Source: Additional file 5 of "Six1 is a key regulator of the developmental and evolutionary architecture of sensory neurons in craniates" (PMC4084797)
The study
The authors alter Six1 in Xenopus embryos, and Six1 and Six4 in mouse embryos, and examine the development and position of trunk sensory neurons, which can lie inside the spinal cord or outside it in dorsal root ganglia.

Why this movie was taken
To follow living cells near the spinal cord in a mouse embryo lacking both Six1 and Six4 (Six1/4 EGFP/EGFP). It shows a cultured transverse slice (about 300 µm thick) of the lumbar region at embryonic day 11, by confocal microscopy with a 10× objective. Green is EGFP made from the Six1 locus; it marks cells in which that locus is or has been active, as the protein is long-lived. SC is the spinal cord. Single panel; one image every 7.5 min for 8 h, according to the caption. The sequence is first unlabelled, then repeated with a dotted line at the spinal cord edge and a magenta square and triangle pointing to EGFP-positive cells. No clock or scale bar is visible in the frames supplied.

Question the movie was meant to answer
How do EGFP-positive cells near the spinal cord behave over time, and does their position relative to its edge change?

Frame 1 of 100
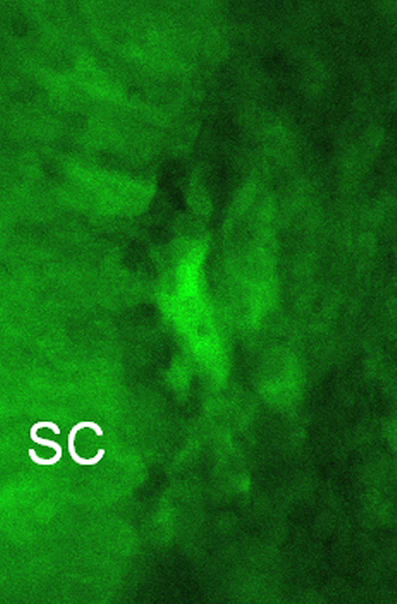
The tissue is the border between the embryonic spinal cord and the territory just lateral to it, where dorsal root ganglia form. In mouse, trunk sensory neurons normally arise from neural crest cells that leave the dorsal neural tube, gather beside it and differentiate, sending one axon branch into the cord and one to the periphery. Their cell bodies stay outside, whereas fish and amphibian larvae also have Rohon-Beard sensory neurons inside the cord. Six1 and Six4 are transcription factors expressed in sensory lineages; here both are missing, and EGFP reports cells that activate, or once activated, the Six1 locus. The slice therefore tests whether such cells hold their place or shift relative to the cord edge.

At the start, the strongest EGFP-positive tissue is an elongated group lying close to the cord's flank and roughly parallel to it, probably several ganglion cells packed together, with dimmer cells lateral to it. A darker, irregular gap separates much of this group from the cord, but a moderately labelled, blunt-ended profile reaches the cord margin nearby. The diffuse signal within the cord could be weak EGFP, out-of-focus light or autofluorescence. One frame cannot show whether any cell is entering, leaving or staying.

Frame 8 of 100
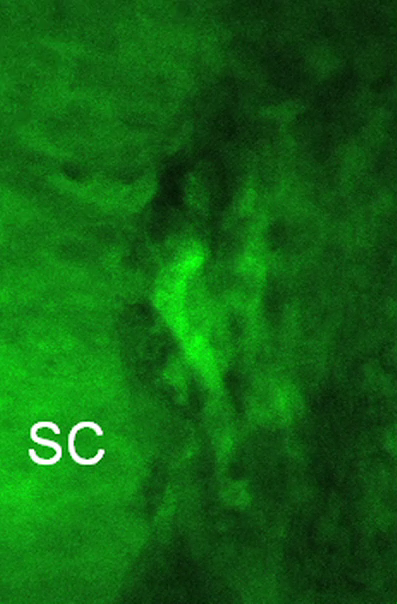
The EGFP-positive cells beside the cord are changing shape and packing while staying outside it. The brightest group begins as a broad, fairly straight band and becomes a slimmer, bent one, with its strongest EGFP concentrated along the cord-facing side. Its blunt bend points at the cord, but that point lies almost where it did at the start, and the dark gap below it persists, so this is remodelling without clear entry. Ganglion cells probably slide past one another and alter their contacts here, though cells drifting through the focal plane would look similar.

Lateral to this group, the dimmer cells resolve into a thinner, more broken column, and a faint strand now continues from the group's ventral end toward a small rounded profile. It could be a process or a line of cells. The blunt profile at the cord margin keeps its tip in place but thins as a dark notch opens along its dorsal side. The whole slice also jitters slightly, so small common shifts are not migration.

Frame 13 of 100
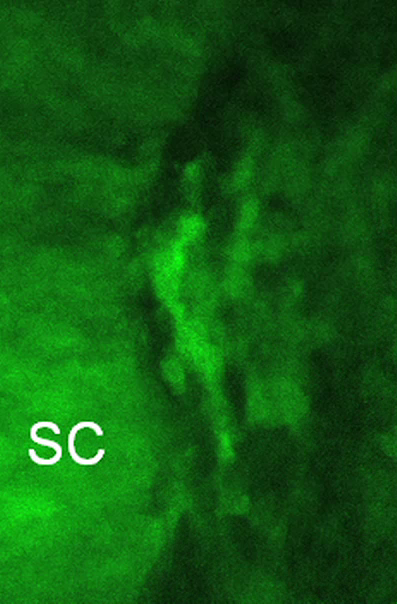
The EGFP-positive group is lengthening along the cord's flank, not crossing into the cord. Its dorsal end and bend shift dorsally while its ventral tip stays nearly in place, and the band narrows as the strand running ventrally becomes brighter and continuous. Dorsal to it, a dim oval profile becomes smaller and sharper, and a faint strand now links it to the group. This fits cells stretching out and sliding along one another or a shared process, but nearby unlabelled tissue also shifts dorsally, so slice deformation probably contributes.

On the cord-facing side, one small rounded profile, probably a cell, becomes distinct but stays outside. The dark gap beside it narrows mainly because the cord margin spreads laterally, by tissue relaxation or a change of focal plane, so closeness here is not evidence of inward migration. The blunt profile at the cord margin has largely faded, so it was probably not a stable bridge of labelled cells into the cord.

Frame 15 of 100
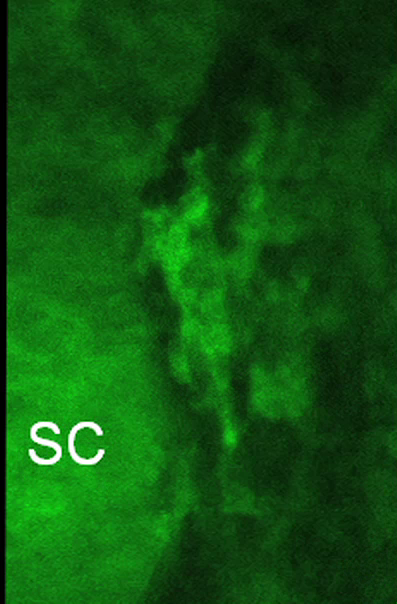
The EGFP-positive group is now reaching toward the spinal cord at its dorsal bend, the first cord-directed change here that common slice drift cannot explain. The field shifts slightly away from the cord, yet labelled material on the bend's cord-facing side, faint at first, brightens and becomes a blunt, forked extension that meets or overlaps the cord margin. A cell or its protrusion is probably advancing along or into that border, though a cell rising into focus could look similar. Contact is not yet entry, and the dark gap persists just ventral to it.

The rest of the group is loosening from a compact band into a branching network. Dim spaces open between its strands, a link to the lateral column becomes clearer, and the small rounded cell stretches and joins the cord-facing strand, so the earlier narrowing was not lasting. The cells are probably exchanging contacts. The ventral strand mostly shifts dorsally with its surroundings, consistent with slice deformation.

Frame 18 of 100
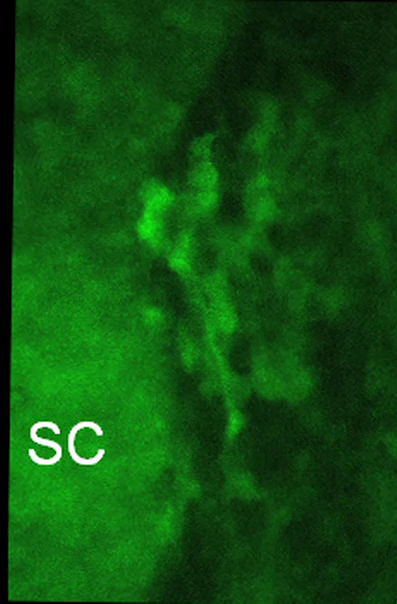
An EGFP-positive pair of cells, or less likely one long cell, is separating from the group and pressing into the spinal cord's edge. The forked extension first fills out into a lobe, then becomes a compact, bright body joined to the strand behind it only by a thin neck. Its tip moves only slightly, but the bright mass behind the tip advances while the cord margin and the neighbouring cells shift the opposite way, so the body gains about one cell width on the cord. This supports cell bodies following their protrusion, as in many migrating cells, rather than a process alone. Two brightness peaks about a cell width apart, divided only by a shallow dip, make a tight pair likely. Whether they have crossed the boundary is unclear, since the margin is blurred here. EGFP cannot build up so much in about 20 minutes, so the brightening probably reflects compaction or better focus.

Ventral to it, a small labelled spot appears on the cord side of the dark gap. It was not seen crossing, so it may have risen into focus. The remaining group keeps opening, and its ventral strand thins into a straight, process-like link.

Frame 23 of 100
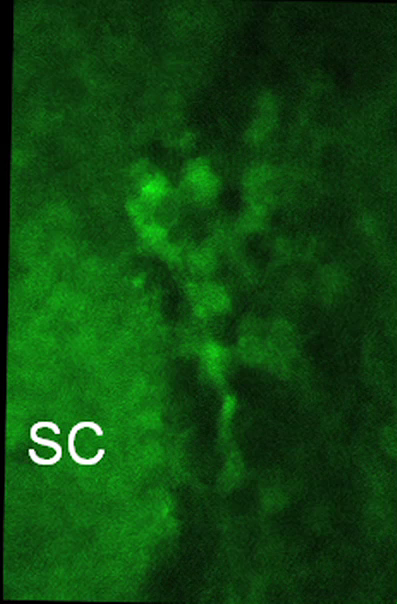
The EGFP-positive cells at the cord edge keep their forward position but do not detach. Their compact body spreads into a curved arc along the edge, and the thin neck becomes a broader trail back to the group, so the separation I described at frame 18 was not lasting. The arc now resolves into a dorsal and a ventral bright body joined by a dimmer bridge, and their spacing grows from about one cell width to nearly two, mostly within two images. A pair of cells moving apart along the boundary is the likeliest reading; one cell with label pooled at both ends is less likely. Their front gains little on the cord beyond the common drift, so contact is clear but entry still is not.

Just lateral to them, an elongated cell draws in its pointed dorsal end and rounds up, perhaps by retracting a process. The straight ventral link fades while a compact labelled body forms farther along it, consistent with retraction or loss of focus. Ventral tissue, including the dark gap, shifts dorsally more than the dorsal cells, so slice deformation adds to this crowding.

The labelled spot within the cord brightens, elongates, then shrinks. It moves dorsally with nearby tissue, giving no evidence of inward migration.

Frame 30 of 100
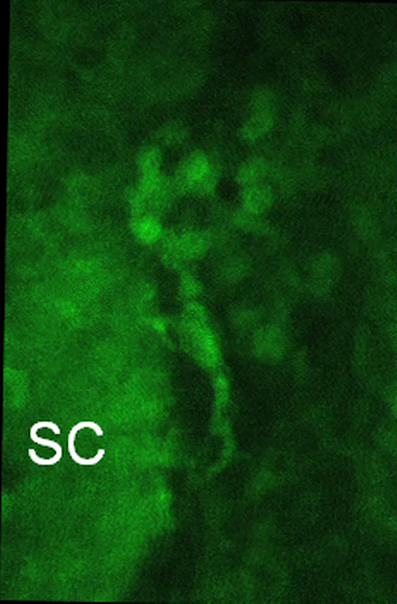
The two EGFP-positive bodies at the cord edge are moving apart along the boundary, not crossing it. Both stay bright with a dim gap between them at first; then the dorsal body dims and stretches dorsally into an arm, while the ventral one gathers into a compact, rounded soma, and the gap partly fills. Two cells changing shape fit this better than one cell shifting its soma along its length, which would not begin as two well-separated bright bodies, though the dorsal cell may also be leaving focus. The arc's cord-facing side gains no ground, even though the field drifts slightly toward the cord.

Ventral to it, two labelled bodies merge into a slender spindle continuous with the ventral strand, whose end now hooks toward the cord. Such a shape suits a bipolar neuron with a process, or cells aligned end to end. The link's return makes lasting retraction, which I considered at frame 23, unlikely.

The earlier spot within the cord fades away. A separate short profile then brightens farther ventrally at the margin, angled toward the spindle; it may be a protrusion bridging the gap, but its origin is not visible.

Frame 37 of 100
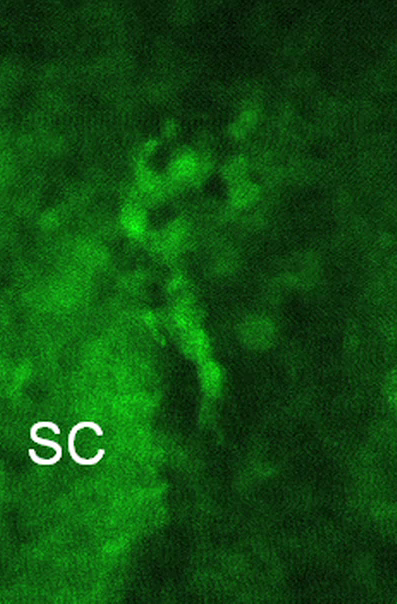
The EGFP-positive cells are holding their place at the cord boundary while the chain behind them reorganises. The compact body at the arc's ventral end shifts cordward only as far as the lateral cells do, so this is slice drift, not entry. Its neighbour meets the middle of the arc and the space between them narrows, suggesting new contacts or tighter packing.

Farther ventrally, the strand loses its hooked tip abruptly, then thins and dims beyond a small swelling that brightens steadily into a rounded body. Cytoplasm or a soma may be gathering there as the distal process retracts, or a second cell in the chain may be coming into focus. The single spindle I described at frame 30 now looks more like two bodies in line.

The short profile at the margin briefly forks, then dims without advancing, weakening the idea of a growing bridge. The dark gap's dorsal part narrows as diffuse signal fills it, but no labelled cell crosses.

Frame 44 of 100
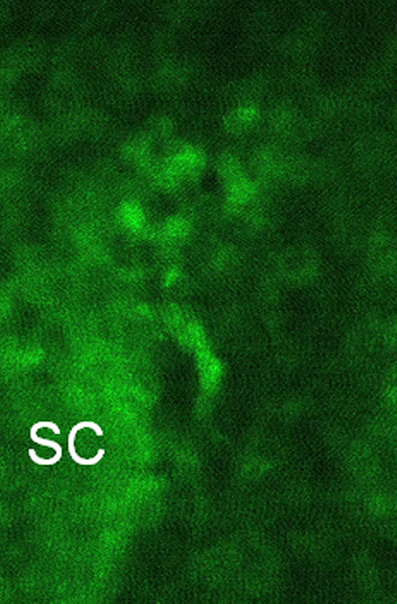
The EGFP-positive cell at the cord boundary is losing its link to the dorsal part of the arc and rounding into a discrete body. The dorsal connection fades first, within a few frames, while a thinner ventral bridge to its neighbour persists. This favours the two-cell reading of the arc, with cells loosening contact, although one cell withdrawing a process or the connection leaving focus would look similar. Diffuse cord signal now lies closer around the cell, but the cell barely moves relative to its lateral neighbours, so the blurred margin has probably shifted and entry remains unproven.

Farther ventrally, the chain is breaking into separate units. A small body at its dorsal end becomes compact and partly detached, the strand below narrows, and the process beyond the swelling shortens and dims, consistent with continued retraction. The short profile at the margin nearly vanishes without crossing. A rounded lateral cell disappears between consecutive images, too abruptly for gradual EGFP loss, so it probably left the focal plane.

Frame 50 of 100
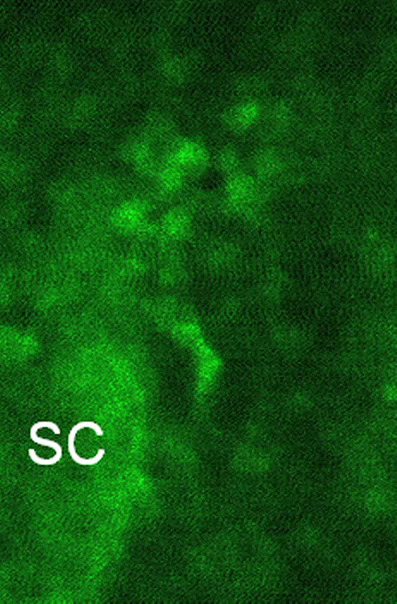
The EGFP-positive cell at the cord boundary is changing shape more than position. Its compact body broadens and dims, and a blunt cordward side edges slightly forward while its lateral neighbour stays put and the bridge between them weakens. It may be starting a new protrusion, but its brightest part barely shifts, and cell flattening or defocus could look the same. Entry into the cord is still not shown.

Ventrally, the chain separates further from the group. The small body between them fades over about three frames, and the strand's dorsal end dims and draws in as a rounded swelling forms there, joined to the larger swelling by a short waist. This supports two cells in line, though one cell gathering cytoplasm as it retracts could also fit. The ventral process shortens a little more.

The cord margin, especially ventrally, moves away from these cells, so deformation or refocusing widens their separation. A labelled profile deep in the cord shifts dorsally, but no cell was seen travelling there from outside.

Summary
Mouse trunk sensory neurons normally form from neural crest cells that settle beside the spinal cord and send axons into it. In other work, mice lacking Six1 and Six4 have abnormal ganglia with immature neurons and fusion between neighbours at lumbar level (PMC4551851). In this mutant slice, the EGFP-positive cells beside the cord remodel continuously rather than forming a stable, compact ganglion. Frames 51–100 repeat frames 1–50 with markers added, so there are 50 time points: 6.1 h at 7.5 min per image. If they span the caption's 8 h, times are about 30% later.

From 0 to about 1.5 h (frames 1–13), a broad group becomes a slim band along the cord's flank. At about 1.75–2.1 h (frames 15–18), a forked extension reaches the cord edge and a compact body, probably a pair of cells, follows it. By 2.75 h (frame 23) the pair spreads into an arc of two bodies. These move apart along the boundary; by 3.6–4.5 h (frames 30–37) the dorsal one is a dim arm and the ventral one a rounded soma. Meanwhile a ventral chain aligns, then shortens. By about 6.1 h (frame 50) the group is looser. Slice deformation and focus changes accompany these events. Overall signal falls, then partly recovers as noise rises, so slow brightness changes should not be read as reporter changes.

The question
The movie answers this partly. EGFP-positive cells are motile and change neighbours and protrusions, and two marked cells move toward the cord. In the annotated repeat, both start outside the dotted line, cross it at about 2.1–2.4 h (near frames 68–70, repeating 18–20) and finish about one cell width or slightly more inside it. But the line is fixed while the tissue moves. Nearly all the true gain falls between frames 13 and about 20, when the cells advance although the margin and lateral cells shift away from the cord. Afterwards they only keep pace with the slice, and the visible ventral margin itself recedes past the line. Comparing frames 13 and 50, the front gains a little over one cell width on the lateral column and slightly under one on the ventral margin. Entry into the cord is therefore compatible with the movie and indicated by the authors' line, but crossing is not independently demonstrated, because the margin beside the cells is blurred. A focus change at frames 14–15 also coincides with the advance. Most cells stay outside. Without a control slice, the movement cannot be attributed to losing Six1/4.

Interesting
1. The advance is a brief burst led by a protrusion. The cells gain about one cell width in under an hour (frames 13–20), then stop gaining and move apart along the edge. Active migration that halts at a barrier would fit; tissue deformation pushing the cells is the alternative. Moderately sure. Label membranes and nuclei, stain laminin for gaps in the cord's basement membrane, mark boundary cap cells, which help maintain the border between central and peripheral nervous systems (PMC4726805), and compare control slices.

2. The group loosens and its chain breaks up (frames 13, 37 and 50). Adhesion may be weak, axons may be retracting, or slice culture may be damaging cells. Confident of the visible change, unsure of cause. Image controls and mutants in three dimensions, stain cadherins and neuronal markers, and check cell death.

3. A labelled profile deep in the cord (frames 37 and 50) was never seen arriving. It could be an earlier immigrant, a cord cell that activated the Six1 locus, or autofluorescence. Low confidence in its identity. Combine neural crest lineage tracing with anti-GFP and sensory markers such as Islet1, and use an EGFP-negative slice to measure background.

